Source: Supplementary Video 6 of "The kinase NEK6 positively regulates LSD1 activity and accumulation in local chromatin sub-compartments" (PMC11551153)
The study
The authors ask whether NEK6 affects LSD1 activity, and how the two proteins are organised in the nucleus, using reporter cells, purified proteins and a light-controlled clustering system in living cells.

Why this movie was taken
It is one of two close-up movies of NEK6 in the Corelet system in living HEK293 cells. Cells were transiently transfected with two constructs: a core of 24 ferritin subunits carrying EGFP and the iLID domain, and NEK6 fused to mCherry and SspB. Blue light (488 nm) makes iLID bind SspB, bringing many NEK6 copies onto each core. Green should report the EGFP core and red the NEK6 fusion, so yellow means both; the colour key is inferred from the constructs. Confocal, 63x objective. The file list gives a 0.25 s interval over 20 s of blue light, the methods 5 frames per second; this file has only 17 frames, so its exact time window is unsure. Single small cropped field, no printed clock or scale bar.

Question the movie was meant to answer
How do NEK6 Corelet assemblies behave during blue light, in position, shape, size and number?

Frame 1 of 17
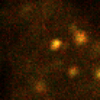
The system is a living HEK293 cell carrying an engineered clustering switch. Each core is a shell of 24 ferritin subunits bearing EGFP and iLID. Blue light undocks iLID's C-terminal helix and exposes a peptide that SspB grips (PMC8239496), so one core can carry up to 24 copies of NEK6-mCherry-SspB. Ferritin by itself only raises NEK6's valency: in other Corelet work mCherry-SspB alone formed no droplets (PMC8924372). If NEK6 molecules also attract one another weakly, loaded cores link into larger assemblies; in that work they appeared at once in blue light and dissolved without it. The movie tests which behaviour NEK6 gives: liquid droplets should drift, fuse and round up, whereas a gel would keep irregular shapes.

NEK6 is already clustered in this first frame. About five foci carry core and NEK6 signals together, above a weak, grainy pool of both that is probably unassembled protein. One assembly is compact and bright; its larger neighbour is mottled, with a faint patch touching it, perhaps a smaller cluster. The dimmer foci may hold less protein or lie out of the focal plane. In the study's wider-field NEK6 movie both signals start diffuse and foci emerge within a few frames, so the light had probably been on for a while here. Clustering by overexpression alone remains possible, and the frame does not show whether the foci lie in nucleus or cytoplasm.

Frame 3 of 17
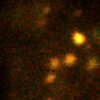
NEK6 assemblies are mobile, and their foci gain signal while the diffuse pool of both proteins dims by about a fifth and the field's total stays nearly constant. That is what continuing capture of free cores and NEK6 would do, so the cell is probably still early in its response to light. Assemblies coming into focus could also brighten them, so recruitment is likely rather than proven.

The compact focus and its mottled neighbour give way to one bright body between their old positions, first oval and then rounder. Two droplets could have merged, but the oval is tilted well away from the line that joined them and at first holds only about two thirds of the pair's NEK6 signal and three quarters of its core signal, and no neck is visible. One focus leaving the focal plane as the other brightened is at least as likely.

The other foci shift by up to a diameter or more between frames, in different directions, while the dark border stays put, so the cell is not simply drifting. They are apparently untethered, probably carried by diffusion or local flow. Such steps make identities uncertain, and with about five clear foci still present, number shows no net trend.

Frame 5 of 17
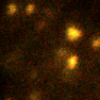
NEK6 assemblies keep moving, and two of the dimmer ones may have joined. The side-by-side pair below the brightest body gives way to one compact body close to their midpoint, carrying nearly all of their combined core signal; its NEK6 signal is about a fifth lower, but clipped at the centre. A liquid pair could join and round up within one interval, although no contact is seen. A frame later one strong focus remains there, displaced by about its own diameter with faint haze beside it, and its core signal is still near that combined value. The third dim focus brightens and then vanishes.

Movement through the thin optical section probably explains much of the remaining change, because core and NEK6 signals rise and fall together. Two foci also appear, one after the other, in the previously diffuse upper region. They arrive already near full size, which suggests entry from another depth or from outside the field rather than new nucleation.

The brightest body narrows, then becomes broader and lopsided. If it is the same assembly, it is not steadily rounding up, which adds no support to its supposed earlier fusion; movement during the scan could also distort its outline. About five clear foci remain, so number shows no trend.

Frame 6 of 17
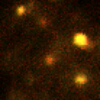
NEK6 assemblies keep moving, and the brightest has probably met its neighbour from the field edge. It is now larger, brighter and smoother, lies between its old position and that neighbour, and has a faint skirt on the neighbour's side. Body and skirt together hold about the same core and NEK6 signals as the two did before, so the neighbour is probably still there, touching or overlapping in depth. Liquid droplets would go on to blend, whereas neighbours that only overlap should part; no joining neck is seen. The body as a whole is not measurably rounder, so the last note's doubt about liquid behaviour stands.

The upper pair gives way to one compact focus midway between them, with faint haze beside it. It is no wider than either predecessor but brighter, with about three quarters of their combined signal, so joining is possible; one assembly moving into focus while the other left would look the same. The lower assembly is apparently displaced and dimmer. If nearest matches are right, the three strong foci share a direction but travel unequal distances, which suggests local flow plus independent motion.

A dim central focus is relatively richer in NEK6 than core, so the two signals do not always match; variable loading or a small focus or timing offset between channels could explain it. Fewer clear foci remain, but depth changes could account for that.

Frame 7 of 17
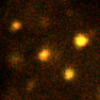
NEK6 assemblies keep moving independently. If nearest matches are right, the brightest body barely moves, the upper focus travels well over its own diameter, and the central and lower foci take smaller, unequal steps in roughly another direction. This weakens the local flow suggested in the last note and fits individual diffusion better. The brightest may move least because larger bodies meet more drag, though one interval cannot show that.

The central focus brightens strongly and its core signal now nearly matches its NEK6 signal. It probably came into focus, so its earlier NEK6 excess need not mean unusual loading; rapid growth is possible but less likely.

The brightest body loses its faint skirt and shrinks somewhat, and its core and NEK6 signals both fall by about a sixth, back toward the level before its neighbour arrived. That argues against a lasting merger: the neighbour probably touched or overlapped it and then moved away. The four clear foci are all compact and most are roughly round, as liquid droplets would be, but optical blur also rounds bodies this small. More foci are clear than a frame ago, yet none visibly nucleates or fuses.

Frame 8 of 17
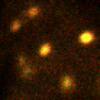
NEK6 assemblies keep diffusing separately, and their movement in depth still explains most of the change. If nearest matches are right, the lower assembly travels most of its own diameter while becoming broader and dimmer in both core and NEK6 signals. That is what leaving the focal plane would do; partial dispersal is possible but less likely so quickly.

The brightest assembly moves about half its diameter, as far as the smaller central one and farther than the upper focus. This weakens the last note's suggestion that greater drag holds it back. It stays smooth and of similar size but becomes slightly oval, about 1.2 times longer than wide, with no partner beside it. A droplet jostled or skewed during the scan could look so, as could a turning gel-like cluster, and its saturated centre hides internal structure.

Another NEK6-rich focus appears beside the dimmed upper one, more likely by entering focus than by nucleating. Two hazy foci now lie close together near the dark border, possibly the two faint ones seen before, but they remain distinguishable, so no fusion is shown.

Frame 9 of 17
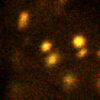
NEK6 assemblies come into close contact over this interval. The two upper foci give way to one rod-shaped body about midway between them, brighter at one end and tilted the same way as the line that joined them but more upright, as if the pair had turned. It carries about as much core and NEK6 signal as the two together, so both are probably in it. Two droplets beginning to coalesce would look like this, but so would two gel-like clusters sticking together, or assemblies overlapping in depth. Liquid behaviour predicts that the rod will shorten and round up; separation would argue against fusion.

The brightest assembly moves over half its diameter and acquires a smaller, elongated companion. A dim gap still divides them, so they are neighbours rather than a merged body. The companion could have budded off, since the saturated centre has shrunk somewhat, but entry from another depth plus slight defocus is simpler.

Another focus appears below the central one as the hazy pair largely fades. It probably also entered focus, since these assemblies still move separately, so the higher count does not establish nucleation.

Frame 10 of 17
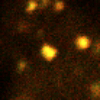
Two NEK6 assemblies have probably fused. The central focus and the one below it, a clear gap apart a frame ago, are replaced by a single body midway between them, larger and brighter than either and stretched roughly along the line that joined them. It holds as much core and NEK6 signal as the two together, to within a tenth, so neither has simply left focus. Two droplets caught partway through coalescence would look like this, with NEK6 contacts rearranging across the interface. Gel-like clusters that stuck together, or assemblies overlapping in depth, would also sum their signals. If the body is liquid, it should stay whole and become rounder.

The rod's test is inconclusive: only faint haze remains near its old place, and the compact focus higher up could be the rod moved and shortened or a newcomer. The brightest assembly stays round as its small companion vanishes. The signal of the two together drops by about a fifth, so the companion probably left focus rather than being absorbed. The lower focus also disappears and others show at the margins, so exchange between depths continues and number remains a poor measure of fusion.

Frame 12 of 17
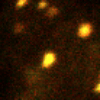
The paired NEK6 body passes its first liquid test, then complicates it. It stays whole, keeps the combined core and NEK6 signals of its two predecessors, and becomes smooth and nearly round, as NEK6 contacts rearranging under surface tension would allow. Two assemblies merely overlapping in depth would be expected to drift apart, so fusion is now well supported. One frame later it is elongated again, roughly across its former long axis, and tapers toward a faint, hazy neighbour. It gains no signal, so it has probably not caught another assembly. At this scale a relaxing droplet should not spontaneously re-stretch, and a stiff, uneven cluster tumbling could look round end-on and long side-on. Movement during the scan could also skew it: in the study's sister close-up, a touching pair becomes one round body within a frame and later looks oval without a partner. Liquidity therefore remains undecided.

The large assembly to its right dims and stretches while moving most of its diameter, then regains its core signal and becomes less elongated. Such quick reversal favours movement through the focal plane over loss and re-recruitment of NEK6. The upper foci also reshuffle, without a clear trend in number.

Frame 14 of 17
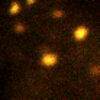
NEK6 assemblies stay mobile, and the central body that had tapered becomes compact again. It first draws in its pointed end while still bright, then becomes smooth and slightly broad, with hardly any net displacement. Surface tension in a liquid droplet would do this, but a stiff cluster turning end-on would too, and because core and NEK6 signals dim together at the end, slight defocus may smooth the outline. The haze beyond its former tip fades without the body gaining brightness, so absorption is not supported. Another faint patch now lies against its opposite side, with no visible fusion.

Two upper foci, if matched correctly, come nearly edge to edge and then move apart. Proximity therefore does not always lead to fusion, although they may have been at different depths and never touched. The large right-hand assembly enlarges and brightens, then shrinks and dims as it shifts, with core and NEK6 signals changing together as movement in depth would cause. It stays slightly oval throughout while its long axis tilts, so mild elongation is not confined to the supposed fusion product. Liquidity remains undecided, and number shows no clear trend.

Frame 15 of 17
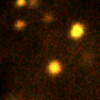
NEK6 assemblies keep moving independently, and the central body, the fusion candidate, now looks round while bright. It travels over half its diameter, loses its slight breadth and gains a brighter centre, so defocus alone no longer explains its smooth outline, as the last note allowed. That fits a droplet relaxing under surface tension, though a stiff cluster turned end-on, or optical blur, could still give this shape.

The faint patch beside it is gone. Absorption is possible, but the body becomes narrower, and the large right-hand assembly also brightens with no visible partner, so movement into focus is the simpler cause for both. That assembly shifts less, in nearly the opposite direction, which argues against one shared flow.

Two foci at the upper edge, if matched correctly, draw close but remain separate as one dims. The focus below them brightens while another to their side fades, again with core and NEK6 signals changing together. Neither fusion nor new nucleation is visible.

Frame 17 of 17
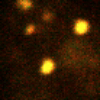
NEK6 assemblies stay separate and mobile to the end. The central body barely moves at first, then travels over half its diameter. Its saturated centre enlarges and its outline lengthens slightly, so the roundness of the last note does not last. Since no partner touches it, a stiff cluster turning, movement into focus or distortion during scanning fits better than a new merger. The large right-hand assembly becomes rounder as it moves away from the central body.

The two foci at the upper edge separate as the fainter moves inward, then give way to one broad, lopsided body between their last positions. They may have joined, but it is mottled, no brighter than the stronger focus and cut by the field edge, so overlap or defocus remains possible. The new broad haze between the large assemblies is probably another cluster out of focus.

Overall, NEK6 forms compact, mobile assemblies. At least one pair very probably fused, since the central body has stayed whole with about the combined signal of its two predecessors. The diffuse pool is about a third dimmer than at the start while the foci together are brighter, which fits continued capture of free protein. Light-driven nucleation and liquid rather than gel-like material remain unproven.

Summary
The Corelet switch gathers up to 24 NEK6 copies on each ferritin core when blue light joins iLID to SspB. If NEK6 molecules also attract one another, loaded cores can link into larger assemblies. About five foci carrying both core and NEK6 are already present in frame 1, so this movie does not show their formation; in the study's wider-field NEK6 movie they emerge from a diffuse start within a few frames. Over frames 1 to 3 the diffuse pool dims by about a fifth while the foci gain signal and the field total holds, which fits continuing capture. The foci move separately and often brighten, fade or vanish as they cross the thin optical section. At frames 9 to 10, two separate central foci give way to one elongated body holding as much core and NEK6 signal as both together. It rounds at frame 11, tapers at frame 12, is compact by frames 14 to 15, lengthens slightly by frame 17 and never splits, so fusion is very probable. The 17 frames would last about 3 to 4 s at the stated rates, or up to 20 s if they were subsampled, so frame numbers are safer than seconds.

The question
The movie answers partly. Position is clearest: assemblies often shift by more than half a diameter between frames, with little shared direction. Shape is mixed: most are compact and round to slightly oval, while frames 9, 10 and 12 show elongated or tapered ones. In size, the frame 10 body is larger than either predecessor, and the foci together gain signal early as the pool dims, but focus changes hide any steady growth of single assemblies. Number fluctuates without a clear trend as foci enter and leave focus, so fusion cannot be read from counts. The central pair supports coalescence, the label the authors' file list gives this movie and its sister, where a visibly touching pair becomes one round body within a frame. Frames 3 to 4 hold a weaker candidate. With no dark period, the movie cannot show light dependence, and because the fused body does not stay round it does not separate liquid from gel.

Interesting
1. The assemblies move fast for their apparent size: typically about 0.7 diameter per frame, against about 0.2 in the wider-field NEK6 movie, though crowding there biases matching toward short steps. They may be smaller than they look, in a more fluid or stirred cell, or filmed at longer intervals. I am confident of the movement, not its cause. Timestamps, a scale bar, a DNA stain, tracking and ATP depletion would test this.

2. NEK6 assemblies can meet without lasting fusion. In frame 6 the brightest body and a neighbour probably touch or overlap, with their signals adding, and by frame 7 the extra signal is gone; its companion in frame 9 also leaves. Weak surface adhesion, gel-like ageing or depth separation could explain why the central pair fused and these did not. Confidence is low to moderate. Fast volumetric imaging, FRAP and measured relaxation after contact would help.

3. The core-to-NEK6 ratio varies up to about 1.5-fold among unsaturated foci of similar NEK6 brightness, so clipping alone does not explain it. Loading may differ, but the NEK6-rich central focus of frame 6 becomes balanced as it brightens through frame 9, which points to a depth offset between channels for that one. Confidence in unequal loading is low. Unsaturated, simultaneous two-channel imaging with bead calibration would test it.

